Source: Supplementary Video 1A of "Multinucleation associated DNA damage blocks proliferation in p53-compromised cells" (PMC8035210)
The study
The authors disturb mitosis in human RPE1 cells with drugs such as a CENP-E inhibitor, which can produce abnormally shaped or divided nuclei, and follow single cells to compare DNA damage signalling and cell cycle fate between nuclear shapes.

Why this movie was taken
It is the solvent control of a set of three (1A DMSO; 1B and 1C are the drug-treated companions). RPE1 cells stably expressing 53BP1-GFP and H2B-RFP were treated with DMSO for 24 h, washed and filmed. 53BP1 is a DNA damage response protein that can gather in bright foci at damage sites; H2B-RFP marks DNA. Layout: 53BP1-GFP top left, H2B-RFP top right, widefield transmitted light lower left, merge lower right (GFP green, RFP red). 40x objective; 27 frames, clock 00:00 to 13:00, read as hours:minutes, so about 30 min per frame. The length of the white scale bar is not stated for the movie.

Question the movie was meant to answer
In control cells leaving mitosis, what shape do the daughter nuclei take, and do 53BP1-GFP foci appear in them during filming, and if so when?

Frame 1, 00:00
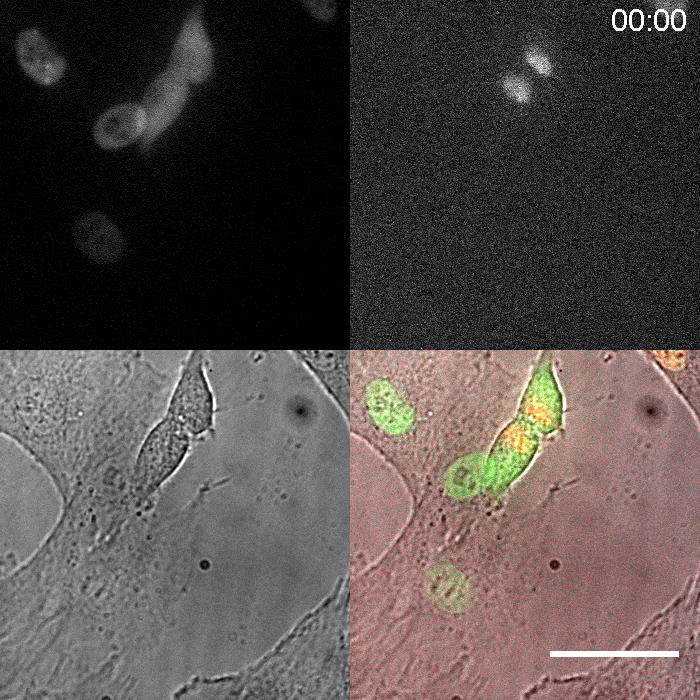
A dividing RPE1 cell has just split its chromosomes and is finishing cytokinesis: two compact H2B-RFP masses, one per daughter, lie on either side of the narrow constriction joining the cells. 53BP1-GFP still fills both daughter cell bodies, with no evident nuclear enrichment, whereas in the interphase neighbours it is concentrated in oval nuclei, with dark gaps that are probably nucleoli. The daughters have therefore probably not yet rebuilt import-competent nuclei, which fits late telophase. H2B-RFP is hardly detectable in most neighbours, probably because of low expression and less condensed chromatin, so 53BP1 is the better guide to their nuclear outlines.

In other work, mitotic kinases keep 53BP1 off damaged chromatin during division. After exit, the envelope reseals, 53BP1 re-enters the nucleus and can gather at breaks, or form G1 nuclear bodies around lesions inherited from incomplete replication. Properly aligned chromosomes normally decondense into one smooth nucleus per daughter; CENP-E inhibition can disturb that alignment and the resulting nuclear shape.

This DMSO control tests how much 53BP1 focus formation follows an undrugged division. The daughters show no distinct foci yet, but with 53BP1 still cell-wide, that says little about damage. The upper-left neighbour has a few brighter nuclear spots, so some focal signal may exist in undrugged interphase cells.

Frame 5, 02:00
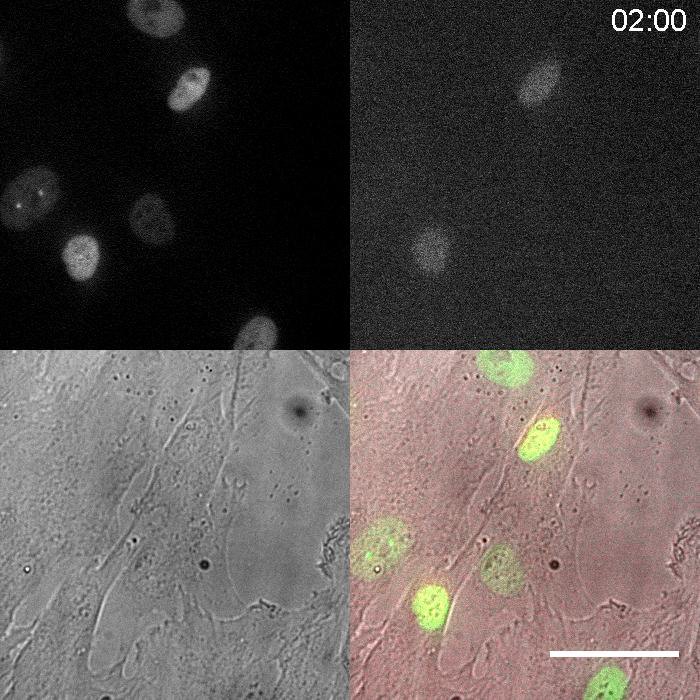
Both daughters have rebuilt import-competent nuclei and entered early G1, supporting the earlier telophase reading. The fast step is over by 00:30: 53BP1-GFP has left the cell bodies and packed into two small, bright nuclei, as expected once the envelope reseals and import resumes. Over the next 90 minutes the nuclei enlarge while 53BP1 and H2B-RFP dim, probably because chromatin decondenses and the nuclei flatten and spread their contents; bleaching may contribute. The daughter cells flatten too, and their nuclei move far apart as the cells migrate.

Each daughter keeps one undivided, roughly oval nucleus. The lower one shows a shallow notch at 01:00–01:30 that is largely gone by 02:00, so it was probably a transient fold. 53BP1 is uneven, with dark patches that are probably nucleoli, but neither daughter has distinct foci, now a more informative absence because the protein is nuclear. By contrast, a larger interphase nucleus that has moved in from the left carries two sharp foci, showing that the reporter can reveal them and that undrugged cells can carry them.

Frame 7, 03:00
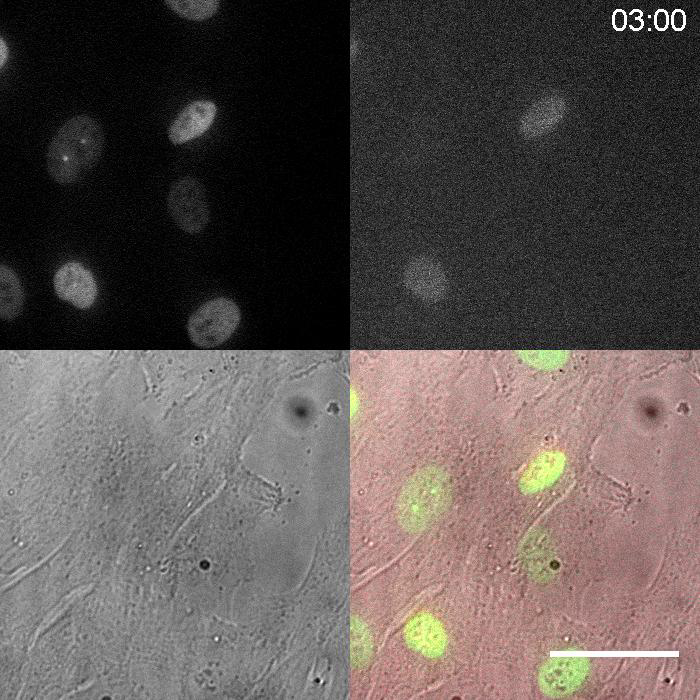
The daughters are continuing through early G1, still enlarging their nuclei but more slowly. Each nucleus gains roughly an eighth to a sixth in area over this hour, against a third or more in the previous 90 minutes, and 53BP1-GFP and H2B-RFP dim a little further, so the fast part of post-mitotic expansion seems to be over but growth is not. The daughter cells still migrate, but their nuclei are no farther apart than an hour ago.

Each daughter keeps a single nucleus. The upper one is a smooth oval, but the lower one is notched again by 03:00, so the earlier note was too quick to call its indentation a passing fold; it may be a recurring weak point or a dent pressed in by the cytoskeleton as the cell moves. A tiny bright 53BP1 point near the centre of this nucleus at 02:30 is barely distinguishable at 03:00 and rises little above the ordinary graininess of diffuse 53BP1, so I would not count it as a focus. The upper daughter has none.

The interphase neighbour keeps both foci for the whole hour, their spacing unchanged as its nucleus travels. They are probably chromatin-bound sites of slow repair or nuclear bodies, though its cell-cycle phase is unknown.

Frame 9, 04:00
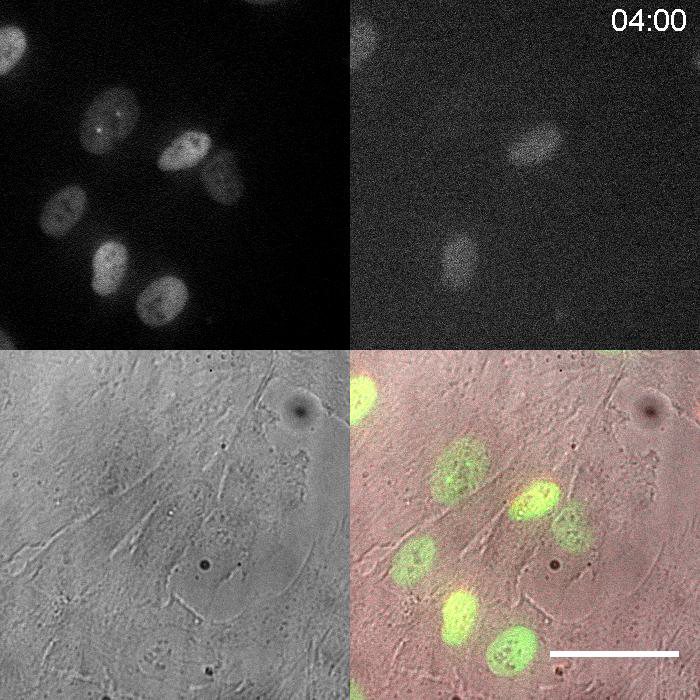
The daughters remain in G1 with 53BP1 spread through their nuclei and no distinct foci in either, about four hours after division, so there is still no sign of a damage response that gathers this reporter. The point seen in the lower daughter at 02:30 has not returned, which favours treating it as fleeting.

Nuclear shape is still responding to migration. The daughters' nuclei, after parting, have now come about a third closer together. The upper one stays oval with one end tapered, whereas the lower one stretches and keeps its side notch through 03:30 and 04:00, giving it a slight waist, though it remains a single nucleus. The dim interphase neighbour beside the upper daughter also becomes indented at 03:30 and is oval again by 04:00. Dents are therefore not peculiar to freshly formed nuclei, which supports cytoskeletal pressure or crowding, although a weak spot left from mitosis could still explain the lower daughter's more persistent notch.

The two-focus neighbour retains both foci at unchanged spacing while its nucleus travels, consistent with chromatin-bound sites.

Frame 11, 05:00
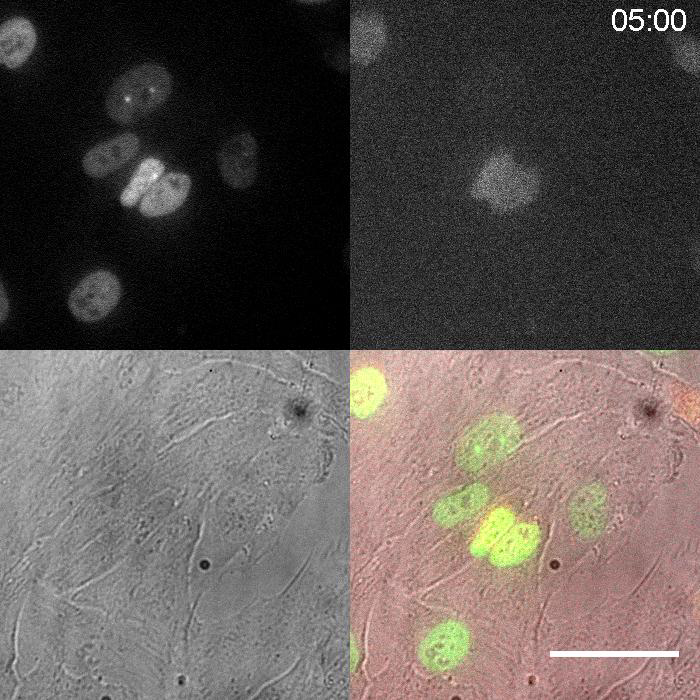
The two daughters have come back together in G1, about five hours after division, their nuclei closing steadily from well apart to side by side. They are still two nuclei: 53BP1-GFP shows a thin dark gap between them, although their weak H2B-RFP signals blur into one patch. Sister cells may simply have migrated together, perhaps still linked by a midbody bridge. Late failure of cytokinesis could also bring nuclei together, and transmitted light shows no clear boundary to decide.

The lower daughter now carries a small 53BP1 focus at its flank. It appears at 04:30, while the nuclei are still separate, and remains at 05:00 on the side facing its sister, so nuclear overlap cannot explain it. It is the first daughter spot to rise above the general graininess, and it lies away from the central position of the doubtful 02:30 point. Relative to its nucleus it is weaker than the two-focus neighbour's foci. It could mark a break or an inherited lesion; its cause is unknown. The sister has none.

This daughter's nucleus has narrowed and keeps its waist. The dim interphase neighbour is indented again at 04:30 and oval by 05:00, with at most a doubtful 53BP1 speck, while the two-focus neighbour retains both foci.

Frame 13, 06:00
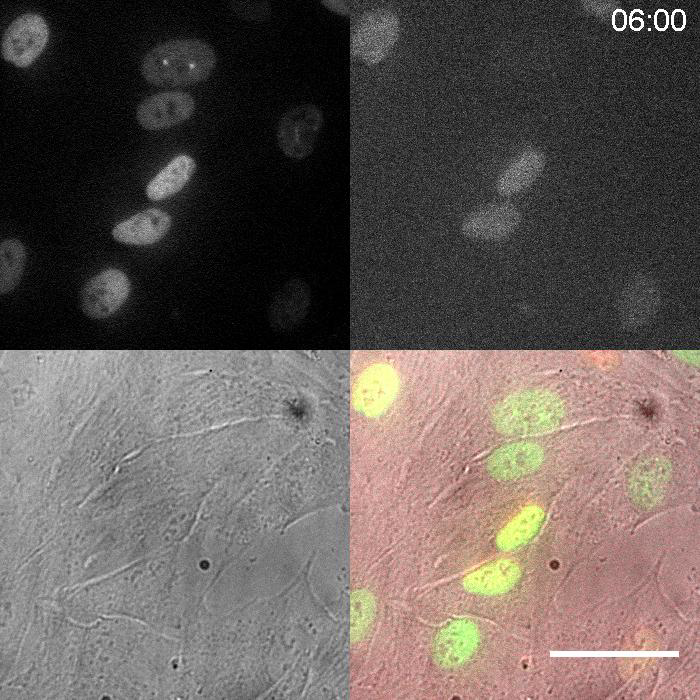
The G1 daughters are moving apart again six hours after division. Their nuclei slide past one another, still touching at 05:30, and by 06:00 a clear gap separates both the 53BP1-GFP and H2B-RFP signals. A boundary in transmitted light appears to run between them, so two migrating sister cells now seem more likely than the failed cytokinesis raised earlier, though neither nuclear movement nor this faint line is decisive.

The slender, brighter nucleus now above its sister is very likely the former lower one, because the other still carries the upper daughter's large dark, probably nucleolar, patch at one end. The slender nucleus has lost its obvious waist, which supports reversible deformation by cytoskeletal forces. Its 53BP1 focus, seen only at 04:30 and 05:00, is already not evident at 05:30; 53BP1 probably dispersed after repair or remodelling, although the site could have left the focal plane. The sister still has no distinct focus.

An undrugged interphase cell gains 53BP1 structures meanwhile. The dim neighbour shows two bright points at 05:30 and a short row at 06:00. Its nucleus had been indented from 03:30 to 04:30, but nothing here shows that the dents caused them, and a nuclear fold or sharper focus could contribute. The two-focus neighbour keeps both foci at similar spacing as its nucleus turns.

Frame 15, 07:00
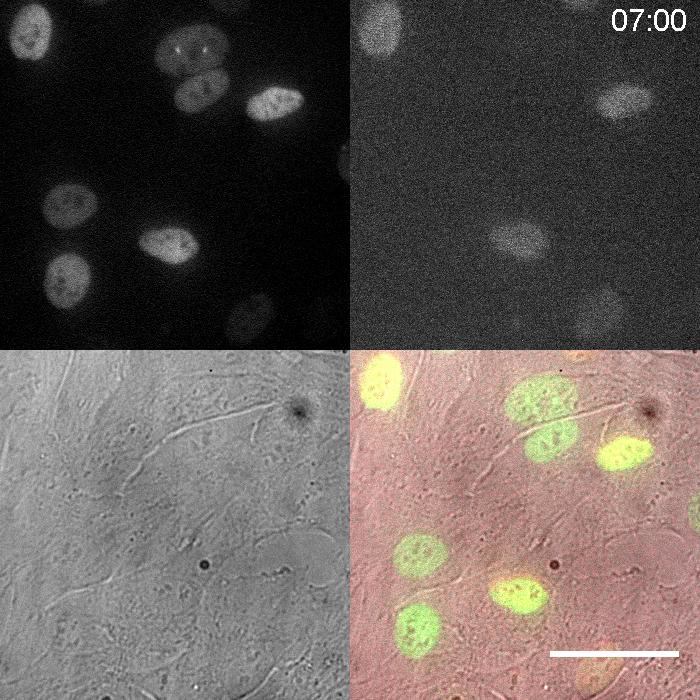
The G1 daughters have now clearly separated as independently migrating cells. Their nuclei move apart moderately until 06:30, then by 07:00 the upper daughter's nucleus travels about one and a half nuclear lengths in half an hour, while its sister's shifts less than half a length. 53BP1-GFP and H2B-RFP both show a gap of roughly two nuclear lengths, with other cells' nuclei nearby, so the failed cytokinesis considered at 05:00 is now very unlikely. The sudden run is probably crawling aided by release of a rear adhesion, or of a lingering midbody link, though neither is visible.

Each daughter still has one undivided nucleus, the migrating one slightly broader and the other tapered. Neither carries a distinct 53BP1 focus, so the focus seen at 04:30–05:00 has stayed away for over an hour, favouring resolution over a brief loss of focus. An interphase neighbour below is notched at 06:30 and oval again by 07:00, another reversible dent.

In the dim neighbour, the row of 53BP1 points is replaced at 06:30 by one compact bright spot, and a spot is still visible at 07:00 as this nucleus leaves the field. Merging of sites, rotation of the row toward the viewer, or a change in focus could each explain this. The two-focus neighbour keeps both foci at unchanged spacing.

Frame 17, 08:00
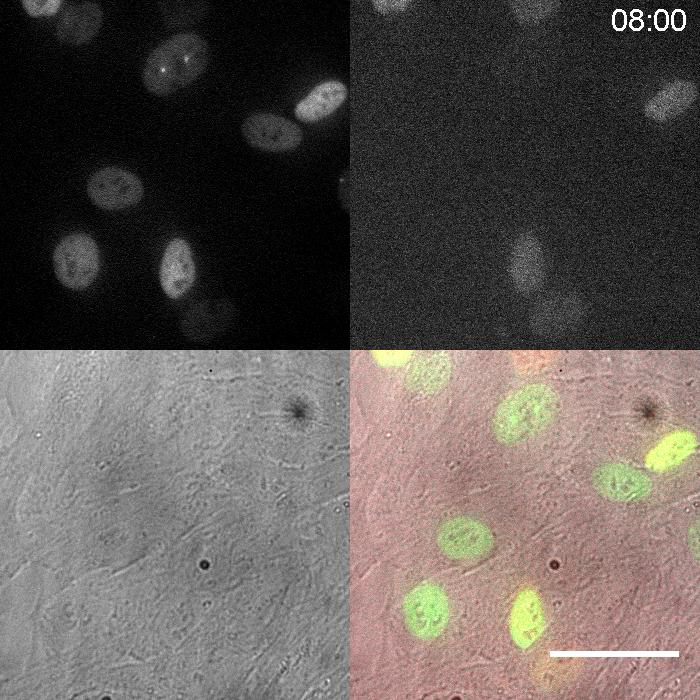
The G1 daughters keep dispersing eight hours after division, but the sudden run has ended. The upper daughter's nucleus now advances less than half a nuclear length per half hour. A short burst followed by steadier crawling fits the adhesion or midbody release suggested at 07:00, still a guess. This nucleus has also narrowed again as it travels.

Its sister shifts only a little and stops, while its nucleus turns through nearly a right angle. The tapered end and a dark, probably nucleolar, patch at the opposite end swing round together, so this is true rotation rather than reshaping. In other cells, dynein and actin pull on the envelope to turn nuclei; here the whole cell may simply have reoriented.

Both nuclei remain single and carry no distinct 53BP1 focus. The lost focus has not returned for about three hours, so resolution remains the likelier explanation. The two-focus neighbour keeps both foci at similar spacing even as its nucleus turns and separates from the dim neighbour, further support for chromatin-bound sites.

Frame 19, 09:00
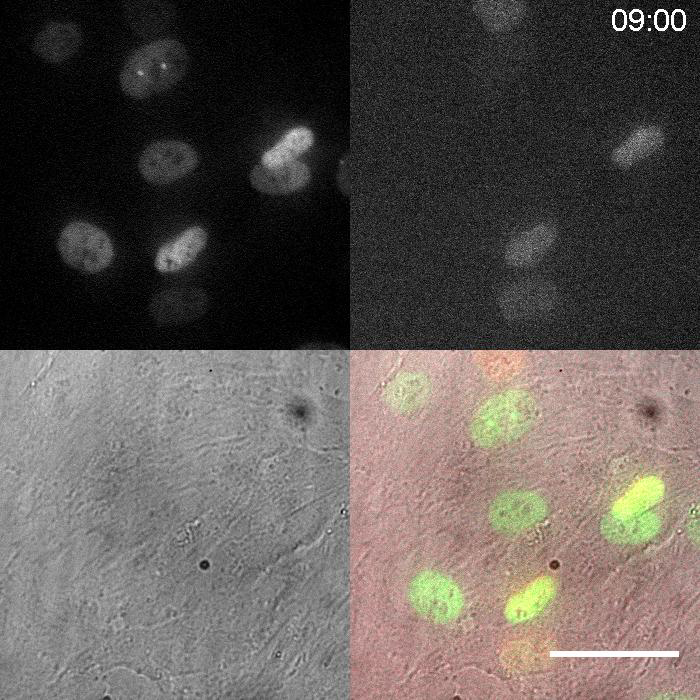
The G1 daughters are approaching each other again nine hours after division, so the separation of 07:00 described a direction of travel that did not last. The upper daughter does most of this. Its nucleus hardly moves until 08:30, then covers nearly a nuclear length toward its sister by 09:00. A second burst, hours after division, weakens midbody release as the explanation and favours ordinary stop-and-go crawling with changes of direction.

On the way, its nucleus slides against a dimmer interphase nucleus until the two overlap in projection, and narrows with a slight waist, probably squeezed as the cells pass over or beside each other. The sister's nucleus turns by about half a right angle, its dark, probably nucleolar, patch turning with it, and slims too.

Both stay single, with 53BP1 diffuse and no distinct focus, so these bends bring no visible focal response in the daughters. The two-focus neighbour keeps both foci. A dim nucleus at the field's edge, probably the neighbour whose 53BP1 points appeared at 05:30–06:30, holds one sharp focus at both 08:30 and 09:00, about twice as bright as its surroundings. If it is the same nucleus, that is a second undrugged interphase cell with 53BP1 structures lasting hours.

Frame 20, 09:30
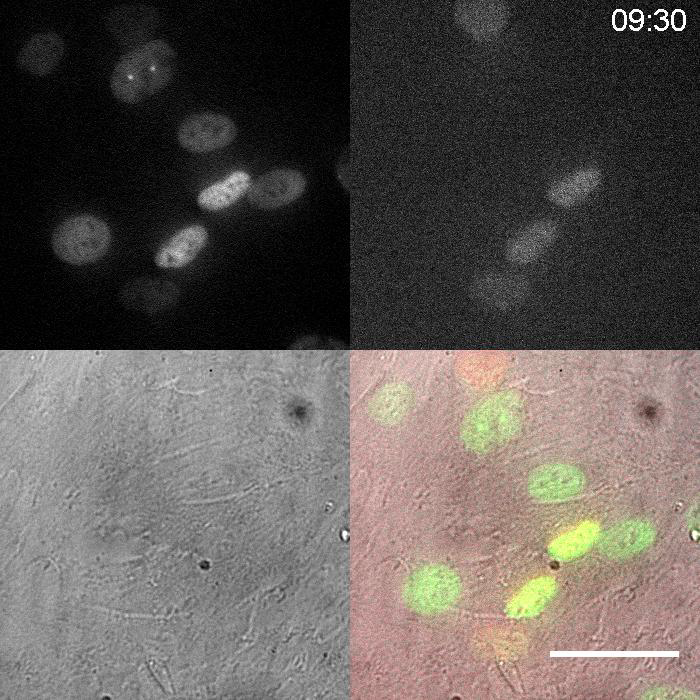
The upper daughter's burst toward its sister speeds up. Its nucleus travels more than a full nuclear length in half an hour while the sister's hardly shifts, roughly halving the distance between them. A third fast step, toward the sister this time, further supports stop-and-go crawling. The two slender nuclei now lie nearly parallel, probably because the cells share a polarity axis or are aligned by their neighbours.

As it moves, this nucleus slides off the dimmer interphase nucleus, leaving the two in contact at their ends. Their overlap was therefore a passing encounter between separate cells. The waist eases into a shallow notch near the narrower trailing end, while the leading end is broader, so much of the deformation recovers as the nuclei separate, as expected if squeezing caused it.

Both daughters keep a single nucleus, and 53BP1 stays granular without a distinct focus, even after this bending. The two-focus neighbour retains both foci at nearly unchanged spacing.

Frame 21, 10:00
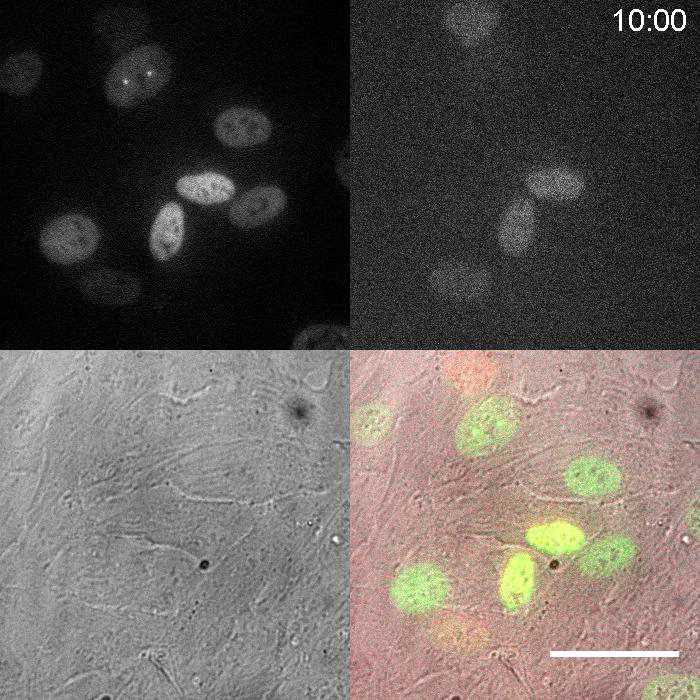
The daughters' approach slows ten hours after division, and their nuclei turn in opposite directions. The upper one advances only about a third of a nuclear length, while the sister now moves a similar distance, leaving their ends close but separate. Each nucleus turns by roughly 30°, from nearly parallel to almost perpendicular, so a stable shared polarity axis, suggested at 09:30, now looks unlikely. In the sister, the dark, probably nucleolar, patch stays at the same end as it swings, indicating true rotation. A bright edge in transmitted light now runs between the nuclei, probably a cell margin, which fits two separate cells meeting.

The upper nucleus has lost its trailing notch and is now slightly pinched near its other end, so its dents shift with local forces rather than mark one fixed weak spot. Both nuclei remain single, with no distinct 53BP1 focus. The two-focus neighbour keeps both foci at unchanged spacing.

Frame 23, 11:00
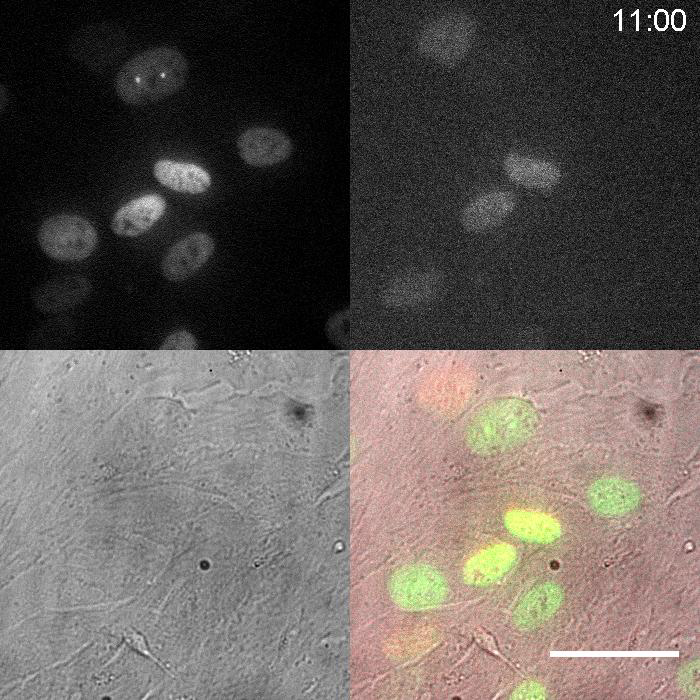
The G1 daughters have stopped closing in and now travel together, eleven hours after division. Both nuclei drift the same way, about a third of a nuclear length by 10:30 and roughly half that by 11:00, with their spacing almost unchanged. The sister cells are probably touching or following shared cues from the neighbouring cells. A narrow gap remains in 53BP1-GFP, but the cell margin suggested at 10:00 is no longer clear.

The sister's nucleus reverses its rotation. Having swung one way by 10:00, it turns back through about 50°, most of it by 10:30, with its dark, probably nucleolar, patches still at the same end. A reversal within half an hour suggests changing cytoskeletal forces or reorientation of the cell rather than one steady spin. The upper nucleus only rocks back and forth, so the two are turned independently despite moving together. Its shallow dent at 10:30 has eased by 11:00, again a reversible deformation.

The dimmer interphase cell leaves the upper daughter, its nucleus moving more than half a nuclear length per half hour, confirming a passing encounter.

Both daughters keep one nucleus without a distinct 53BP1 focus, while the two-focus neighbour retains both foci at unchanged spacing.

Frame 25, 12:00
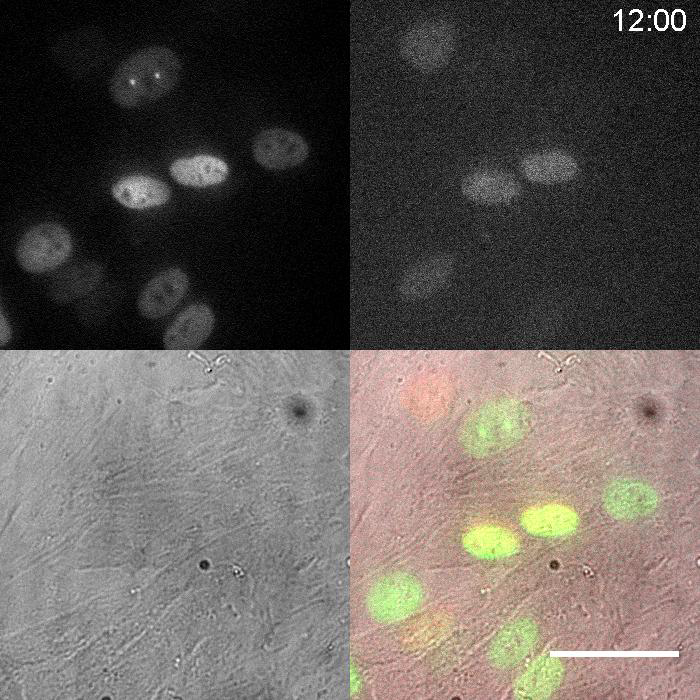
The G1 daughters still keep company at twelve hours, their nuclei drifting only slightly and holding nearly constant spacing, but they have swung from a steep angle into a nearly parallel, almost end-to-end arrangement. Most of this is the sister's nucleus turning another 45° or so by 11:30, then settling. Its dark, probably nucleolar, patch remains at the same end, so the nucleus rotates rather than reshapes. The upper nucleus turns less. Because the shared alignment was lost once before, it may be temporary, perhaps imposed by the surrounding cells.

The upper nucleus gains a shallow dent by 12:00 near the end facing its sister, but both nuclei remain single. The sister's 53BP1 has a slightly brighter patch by 12:00, broader and fainter than the neighbour's foci, so I would not call it a focus. The two-focus neighbour keeps both foci at similar spacing.

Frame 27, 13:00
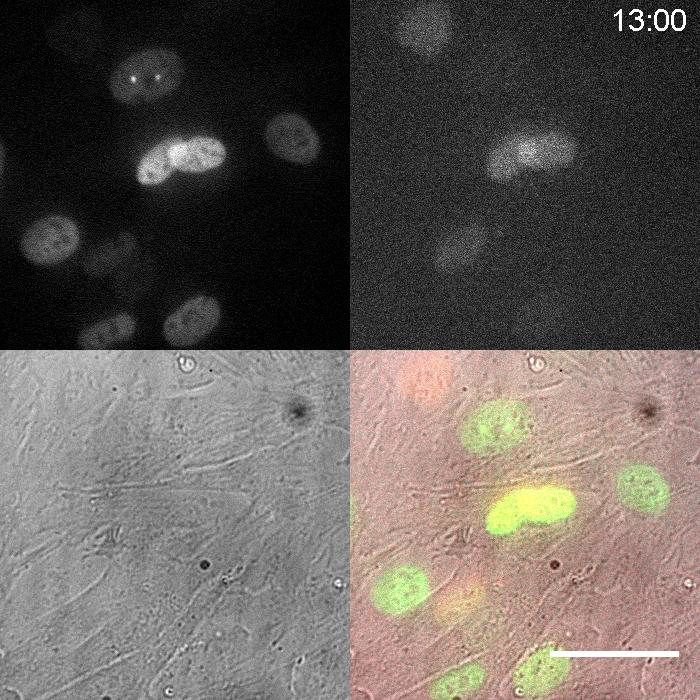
The daughters collide at the end of the movie, thirteen hours after division. Their nuclei stay close but separate at 12:30, then the sister's moves rather more than half a nuclear length by 13:00, elongating and turning as it slides over or under the upper one. 53BP1-GFP and H2B-RFP both brighten where they overlap, as expected from two nuclei stacked in projection, so this is neither a focus nor a bilobed nucleus. One cell probably crawled partly across the other; their long separation at 07:00 argues against a shared cytoplasm.

Before they overlap, 53BP1 becomes uneven within the sister's nucleus. At 12:30 its brighter patch persists and its leading end falls to about half that level, whereas H2B-RFP along the same axis drops only by about a fifth. Tilt or thickness alone should dim both, so 53BP1 has probably shifted relative to chromatin, although a focus difference between channels could contribute. The patch is not evident outside the overlap by 13:00 and is too broad for a focus.

Thus, this undrugged division gave two single, mostly oval nuclei, with one short-lived focus at 04:30–05:00. The neighbour's two foci have lasted about eleven hours. My "G1" label for the later daughters was assumed; without a cell-cycle marker, they may have entered S phase.

